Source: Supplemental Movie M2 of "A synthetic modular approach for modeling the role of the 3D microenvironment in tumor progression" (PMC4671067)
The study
The authors culture human WM239A metastatic melanoma cells on or inside synthetic PEG hydrogels that carry an adhesive peptide (CRGDS) and are crosslinked by a peptide that matrix metalloproteinases can cut. They test how gel stiffness and non-contact coculture with primary human dermal fibroblasts affect the tumor cells.

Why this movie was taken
It follows WM239A clusters inside a gel in the coculture condition. Single cells were encapsulated at low density and grown for 7 days into clusters; collagen containing fibroblasts was then added as a ring around the gel disk, so the fibroblasts are not in direct contact with the clusters. The matching figure starts on day 12. Single grayscale panel without a fluorescent marker, apparently transmitted light; the methods describe minimum intensity projections of 500 µm z-stacks (10 µm steps), drift-corrected and contrast-enhanced. The printed clock runs from 0 to 57 hr, about 3 h per frame. The scale bar is unlabelled; it is 25 µm in the matching figure and probably the same here.

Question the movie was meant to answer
How do the clusters and their cells behave over time in the gel under fibroblast coculture, in shape, size and position?

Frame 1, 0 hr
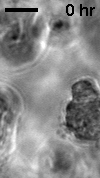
WM239A melanoma cells here grow as compact colonies, each probably descended from one cell trapped in the PEG gel a week or more earlier. The mesh is too tight for a cell body to squeeze through freely, so to divide, spread or move the cells must deform the gel or cut its peptide crosslinks with matrix metalloproteinases, while integrins can grip the CRGDS peptide. Fibroblasts in the surrounding collagen ring cannot touch the colonies; they can act only through soluble factors such as growth factors, cytokines or proteases diffusing inward. The experiment asks whether, under that influence, clusters stay rounded and simply enlarge, or loosen and send cells into the gel.

At the start the clusters are still cohesive. The sharpest one, about 45 µm tall if the bar is 25 µm, has a smooth-edged lobe on a larger, granular body, which suggests a multicellular mass growing unevenly, although individual cell borders cannot be resolved. A few small bodies lie against its lower flank; they could be blebs, fragments or short protrusions. Neighbouring clusters are rounded and blurred, and the gel between them shows no clearly elongated invading cell. Because depth is projected, apparent neighbours may lie at different levels.

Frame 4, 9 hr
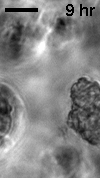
The cluster's cells are rearranging while staying together. The sharpest colony starts with a distinct lobe on a broader body. The notch between them shallows by 3 hr, and the outline is nearly egg-shaped by 6 hr. By 9 hr the margin is knobbly, with bumps a few micrometres across. The colony is slightly longer, but its lower flank has drawn inward, so this looks more like reshaping than simple growth; part of it lies out of view, so volume cannot be judged.

Such hours-long change probably reflects actomyosin contraction and cells shifting against one another, perhaps within space opened by matrix metalloproteinases. The bumps could be rounded cell surfaces or blebs, and division is not resolvable. The small bodies beside the colony stay put as its flank withdraws, so they are more likely fragments held in the gel than protrusions. No cell is seen leaving. The neighbouring clusters also change appearance, but focus may contribute.

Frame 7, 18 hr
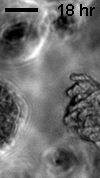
The colony is shifting from a knobbly, packed mass to one with elongated, angular edge cells. A small point on its upper flank at 12 hr is replaced by a blunt hooked lobe at its top by 15 hr. The larger change comes in the last 3 hr: a finger about 5 µm thick and a wedge below it now stand out, separated by clefts, and the interior looks faceted, as if individual cells or folds were more distinct. Sharper focus may exaggerate this.

Edge cells are probably extending actin-driven protrusions, gripping CRGDS through integrins and cutting crosslinks locally. The tips advance only about 3 µm, however, so loosening or retraction between them could contribute. All remain attached, so this is not yet escape, and fibroblast influence cannot be judged without a control.

The opposite colony's edge moves about 2–3 µm toward the intervening gel while its interior comes into clearer view, so growth, displacement and focus cannot be separated. The small bodies have faded from view, leaving their identity as trapped fragments unconfirmed.

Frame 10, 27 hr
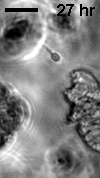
A single cell, or a small cell-like body, has now left the colony and is crossing the gel, the first escape seen here. At 21 hr a fine process projects from the colony's top, where the finger had been. By 24 hr a spindle-shaped body lies beyond it, with a thin process forward and a short rear tether toward the colony. At 27 hr that tether is gone, and the body trails behind a leading process about 8–10 µm long.

It advances about 2.5 µm per hour. The process-first sequence fits a cell that probes with actin, grips CRGDS and clears a path with matrix metalloproteinases. The elongated shape does not settle the mode, because elongated as well as rounded cells of this melanoma line have been reported to migrate in similar gels by proteolysis driven by cortical contraction [PMC3857815]. The body is only about 7–9 µm long, so a motile fragment remains possible.

It heads toward a neighbouring cluster, but contact is uncertain in projection and one track cannot show attraction. The parent colony stays cohesive while its edge remodels: a rounded lobe about 8 µm wide bulges from the flank at 21 and 24 hr and has sunk back by 27 hr.

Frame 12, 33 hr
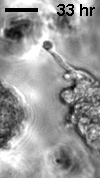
The colony is sending a second, larger protrusion along the route the escaped body has just taken. That body advances about 10 µm by 30 hr, then loses its leading process, rounds up and moves only 1–2 µm more by 33 hr. Meanwhile a fine process about 11 µm long emerges from the colony's top at 30 hr. By 33 hr it is a tapering strand over 20 µm long and up to about 4 µm thick, reaching the rounded body, at least in projection.

The shared route suggests that the first body left softened or cleaved gel, an easier path for actin-driven extension; in collagen, leader cells are known to open such tracks. A soluble cue or a hidden tether could also explain it. Whether the strand is one elongating cell is unclear. The rounded body may be pausing, blocked or dying.

On the colony's flank, a lobe about 10 µm wide rounds up and protrudes further, perhaps one cell loosening from its neighbours, but it remains attached.

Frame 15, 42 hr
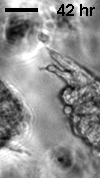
The colony is moving from thin probes to a broader advance into the gel. The strand's tip advances only about 4 µm in 9 h, but an oval swelling about 5 µm thick lies just behind it at 36 hr, and by 42 hr the trunk is a broad wedge. A cell body is probably moving in behind the leading tip, widening the path by proteolysis and pushing. No border divides the wedge, so one spreading cell explains it as well as a file of several.

A second finger emerges beside it by 39 hr, next to a small bright sphere at the strand's base, and by 42 hr carries a bulbous end with a process about 6 µm long. It makes its own route, so pre-softened gel cannot explain all the outgrowth. The opposite colony also extends a thin process, visible from 36 hr and lengthening by 42 hr, so protrusion is not unique to one cluster.

The escaped body moves about 2 µm by 36 hr and 4 µm more by 39 hr, then stalls; a gap now separates it from the strand, weakening the tether idea. The rounded lobe remains attached, with a new 6 µm sphere, perhaps a bleb, beside it.

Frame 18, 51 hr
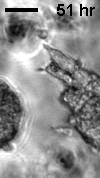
A second cell-like body leaves the colony, this time from the lower flank. Nothing projects there at 45 hr; by 48 hr a tapered process points into the gel. At 51 hr a teardrop about 16 µm long, tip forward with a rounded rear, lies a few micrometres clear, at least in projection. Its tip advances about 7 µm in 3 h, close to the first escape's pace, and its larger size makes a whole migrating cell more plausible. The new site suggests that dispersal does not depend on one pre-cut track. The 6 µm sphere slides about 6 µm along the flank toward this site by 45 hr and is gone by 48 hr, so it may have flattened into the colony or become the leaving body.

The first strand now looks like a single spindle-shaped cell, about 26 by 10 µm and still attached. The second finger thickens and loses its tip process by 48 hr, then regrows it by 51 hr, probably probing before committing. Between them a dark, granular, rounded body about 8 µm wide builds up by 51 hr, with a smaller dark knot at the strand's base. These could be rounding or dying cells, or overlapping material in the projection.

The flank lobe flattens back into the colony. The opposite colony withdraws its process, leaving a rounded bulge by 48 hr, while the first escapee stays rounded and nearly stalled: a protrusion here does not guarantee escape.

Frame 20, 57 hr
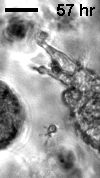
The colony keeps pushing outgrowths into the gel, but advance is stop-and-go and no further body separates. Its first strand extends about 10 µm by 54 hr, slipping past the rounded first escapee, then pulls back several micrometres; by 57 hr its tip meets that body, at least in projection. Contact or fusion is unproven. The strand's rear edge is now outlined against the colony, as if one spindle-shaped cell were becoming distinct while still touching its neighbours.

The second finger thins into a longer process, then a bulb about 6 µm wide appears partway along it. Cytoplasm is probably being squeezed along a contracting process; travelling constrictions are reported for fibrosarcoma cells in similar gels [PMC3857815]. The dark granular body between the two outgrowths persists and darkens, and fine processes or debris spread from the dark knot at the strand's base. Neither leaves, and death is not established.

The second escapee moves roughly 9 µm by 54 hr, already rounding, then shifts less than 2 µm as it contracts to about 6–7 µm and bears several fine, branching processes. It may be probing for adhesion or have lost a dominant front. Its small rounded size weakens my earlier whole-cell reading; a motile fragment is again possible.

The flank lobe rounds up once more but stays attached. The opposite colony loses its small bulge, and its edge moves about 3 µm toward the gap, within the range of its earlier back-and-forth.

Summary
WM239A melanoma colonies sit in a tight PEG mesh, where cells hold to one another, can grip CRGDS through integrins, and probably open space with metalloproteinases and actomyosin force. Over 57 h one colony changes from a compact, lobed mass (0 hr) to a remodelling cluster with distinct fingers at its edge (18 hr), then to a source of invading strands. A small cell-like body leaves along a thin process by 24–27 hr, rounds up and slows by 33 hr. A strand follows the same route, reaching it in projection at 33 hr, broadens into a wedge by 42 hr and resolves into what looks like one spindle-shaped cell, still attached, by 51 hr. A second finger makes its own path from 39 hr. A second body leaves the lower flank by 51 hr, rounds by 54 hr and nearly stops by 57 hr. A dark, granular body builds up between the two outgrowths from about 45 hr and persists. Extension, retraction and rounding alternate, so dispersal is intermittent while most of the colony stays cohesive. The opposite colony briefly extends a process, withdraws it and ends smooth-edged. Matrix cleavage, adhesion and fibroblast signals are inferred, not seen.

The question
The movie answers this partly. Shape is clearest: the main colony goes from compact (0 hr) to lobed and fingered (18 hr), then to branching outgrowths (33–57 hr), while its neighbour stays largely rounded. Position is also fairly clear: two cell-like bodies separate (27 and 51 hr), travel at about 2–3.5 µm per hour when moving, then stall. The opposite colony's edge ends several micrometres further toward the gap, though it moves back and forth and its focus changes. Size is poorly answered, because both colonies are cropped, depth is projected, and cell number and division cannot be resolved. With no gel lacking fibroblasts for comparison, the movie shows what happens under coculture, not whether fibroblasts cause it.

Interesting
1. A strand follows the first escapee's route (27–33 hr). The escapee may leave cleaved or softened gel. The shared path is fairly certain in projection; the cause is not. A cleavage-reporting peptide with tracer beads, with and without a metalloproteinase inhibitor, would test it.

2. Both escapees end as rounded bodies about 6–7 µm across, small for a melanoma cell, and nearly stall (33–57 hr). Rounding alone need not mean arrest, since rounded cells of this line are reported to migrate by contraction and proteolysis in similar gels [PMC3857815]. They could be motile fragments, dying cells or paused cells, and the dark body beside the strands (45–57 hr) raises the same question. Rounding is clear; identity is uncertain. Nuclear and membrane labels with a caspase reporter, plus a Rho-kinase inhibitor, would distinguish these.

3. Neighbouring colonies differ: one keeps invading while the other withdraws its single visible process by 48 hr and ends smooth. This could reflect clonal state, local gel stiffness or exposure to soluble factors. The contrast is moderately certain, from only two cropped colonies. Tracking many whole colonies by distance from the fibroblast ring, with local stiffness mapping and clonal barcodes, would separate these.

